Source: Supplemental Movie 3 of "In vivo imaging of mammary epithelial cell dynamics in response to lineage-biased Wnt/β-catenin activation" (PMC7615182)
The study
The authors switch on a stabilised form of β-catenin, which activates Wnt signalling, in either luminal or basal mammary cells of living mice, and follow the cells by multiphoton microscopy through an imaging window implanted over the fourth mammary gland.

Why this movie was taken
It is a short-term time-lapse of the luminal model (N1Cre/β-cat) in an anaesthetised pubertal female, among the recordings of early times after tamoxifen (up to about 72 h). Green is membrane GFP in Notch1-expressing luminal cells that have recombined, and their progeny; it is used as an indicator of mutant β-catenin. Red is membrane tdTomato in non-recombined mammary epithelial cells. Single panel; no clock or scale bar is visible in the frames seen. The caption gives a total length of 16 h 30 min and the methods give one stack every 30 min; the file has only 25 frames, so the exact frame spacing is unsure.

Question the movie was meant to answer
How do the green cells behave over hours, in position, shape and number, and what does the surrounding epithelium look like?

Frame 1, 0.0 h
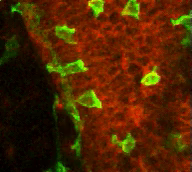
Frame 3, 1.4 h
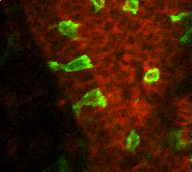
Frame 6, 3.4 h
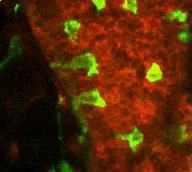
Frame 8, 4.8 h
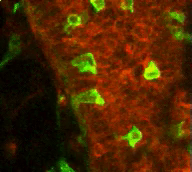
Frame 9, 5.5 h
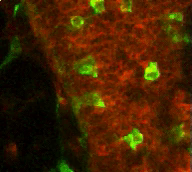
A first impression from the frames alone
A mutant luminal cell loses its neck to the margin, rounds and ends deeper in the epithelium while its neighbour stays attached. Seen: the cell starts with a broad inner body and a thin knobbed neck reaching the margin (frames 1-5). The neck dims and shortens (frames 6-8). A brief tapered form returns at frame 10. From about frame 13 the cell is compact and rounded, with no visible link, and ends roughly one cell width farther in. The adjacent partner keeps its marginal contact in the same sections, so a uniform focus change does not easily explain the loss. Known: luminal-cell position depends on adhesion and on contact with basal cells or matrix, and beta-catenin acts both at junctions and in Wnt signalling. Inference: this could be loss of basal anchorage, ordinary end-bud cell shuffling or early extrusion. The section change between frames 15 and 16 and possible cell tilt limit confidence. In the study's film without the mutation, cells also shorten such processes, so mutant specificity is unproven.

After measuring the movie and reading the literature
Luminal cell pulls in its foot and rounds
One labelled mammary cell, of two that reached the edge of the duct, lost its visible thin foot over about seven hours and became round while the other stayed attached; the paper's own supplementary figure tracks what appears to be this same cell, and the cause is untested.

What cannot be tested comes first. There is no image volume, no matched long control movie and no staining, so whether the foot truly detached, and why, stays open.

Pubertal mammary ducts can have several layers of luminal cells inside a basal layer. Here green marks luminal cells that have probably also received stabilised beta-catenin. Two tracked green cells reach toward the edge of the duct. One of the two changes as the first reader said: its foot fades and shortens over frames 5 to 9, and from frame 11 it is compact and smooth to the end, more than nine hours. The other keeps contact and lengthens.

A focus jump explains this poorly. A fibre outside the duct that reports the plane is bright in some frames and dim in others, both while the foot is present and after it has gone. Against this, the red texture drifts steadily and jumps at frame 16, so a foot hidden outside the plane is not excluded.

The inward shift was overstated. The inner edge moves about 15 pixels on a 20-pixel body, but red tissue beside it also moves inward by roughly 5 to 9 pixels. The cell's own shift is perhaps a third to half a width, and that correction varies with where tissue is sampled. The reader's refuting condition, the same shift in red neighbours, is partly met for position, not for the foot.

The paper already shows the event. Fig. S2A marks with an asterisk what by position and neighbours is this cell, elongated at 0 h and round from 8 h. The text read does not describe rounding; it calls the tissue morphologically normal and says wild-type cells intermittently reach the basal layer.

In Movie S4 one more cell loses its process and rounds, then changes shape again, but it comes from the same overview. Neither of two movies without the mutation shows full rounding, although processes shorten or contacts change; the only control time-lapse lasts six hours. Another laboratory found end-bud cells exchanging positions but duct cells remarkably static.

I favour ordinary process retraction with some tissue movement, at about 55 percent. Session-wide stress is a serious rival: two or three of five tracked cells simplify their shape, though the partner lengthens. A role for the mutation is untested, and the attached partner with the same label speaks against it. What remains beyond the source figure is a measured time course for one cell.

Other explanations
1. Session-wide stress from imaging or anaesthesia, about 25%. For: the lower cell loses arms, the upper-left shrinks, the upper-right breaks into small pieces, and S4's cell in the same overview rounds at similar hours; mean red falls from about 109 to 88. Against: partner lengthens; red texture contrast shows no trend. Not testable without a long control.
2. Beta-catenin-driven loss of anchorage or early lesion step, about 7%. For: later lesions are compact and round. Against: partner has the same label and stays; no significant early difference in clonal expansion to 72 h. GFP is a proxy for the mutation.
3. Plane, tilt or registration hides a retained neck, about 8%. For: steady texture drift, jump at frame 16. Against: neck presence does not follow the stromal plane marker.
4. Early apoptosis, extrusion or mitotic rounding, about 5%. Against: no fragments, exit or division of this cell. S4's two late bodies could be a division or another cell.

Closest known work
PMC7615182 (source, opened): nearest; plots this cell in Fig. S2A and reports intermittent basal contacts in wild type. Left as new: only the measured timing of the retraction and the tissue-corrected shift, in one cell.
PMC8217050 (passages opened): in vivo time-lapse of pubertal mTmG mammary cells; end-bud cells exchange position without directionality, duct cells remarkably static. Same: cell rearrangement in living gland. Differs: wild type, positions rather than process retraction; its static ducts weigh against easy shuffling if this field counts as duct.
PMC12746711 (passages opened): organoid luminal cells use protrusions and intercalate radially. Same: basally directed protrusions. Differs: culture, mostly toward the basal layer.
PMC4331521 (title and opening only): Notch1 lineage tracing. Ewald 2012 and Lafkas 2013 known only as cited by the source; not opened.

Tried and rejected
- Whole-frame red phase correlation for drift: small, inconsistent; replaced by masked local tracking.
- Red margin near the partner by half maximum: fails in frames 22-25 (61-63 px); not used.
- Opened-mask centroid of the partner: often missing; not used.
- Red contrast loss as tissue decline: contrast ratio 0.134-0.161, no trend.
- Full cell-width inward shift: reduced after tissue correction.
- S4 as independent repeat: rejected.
- 'Probably reversible', from my first draft: dropped; this cell never re-extends.

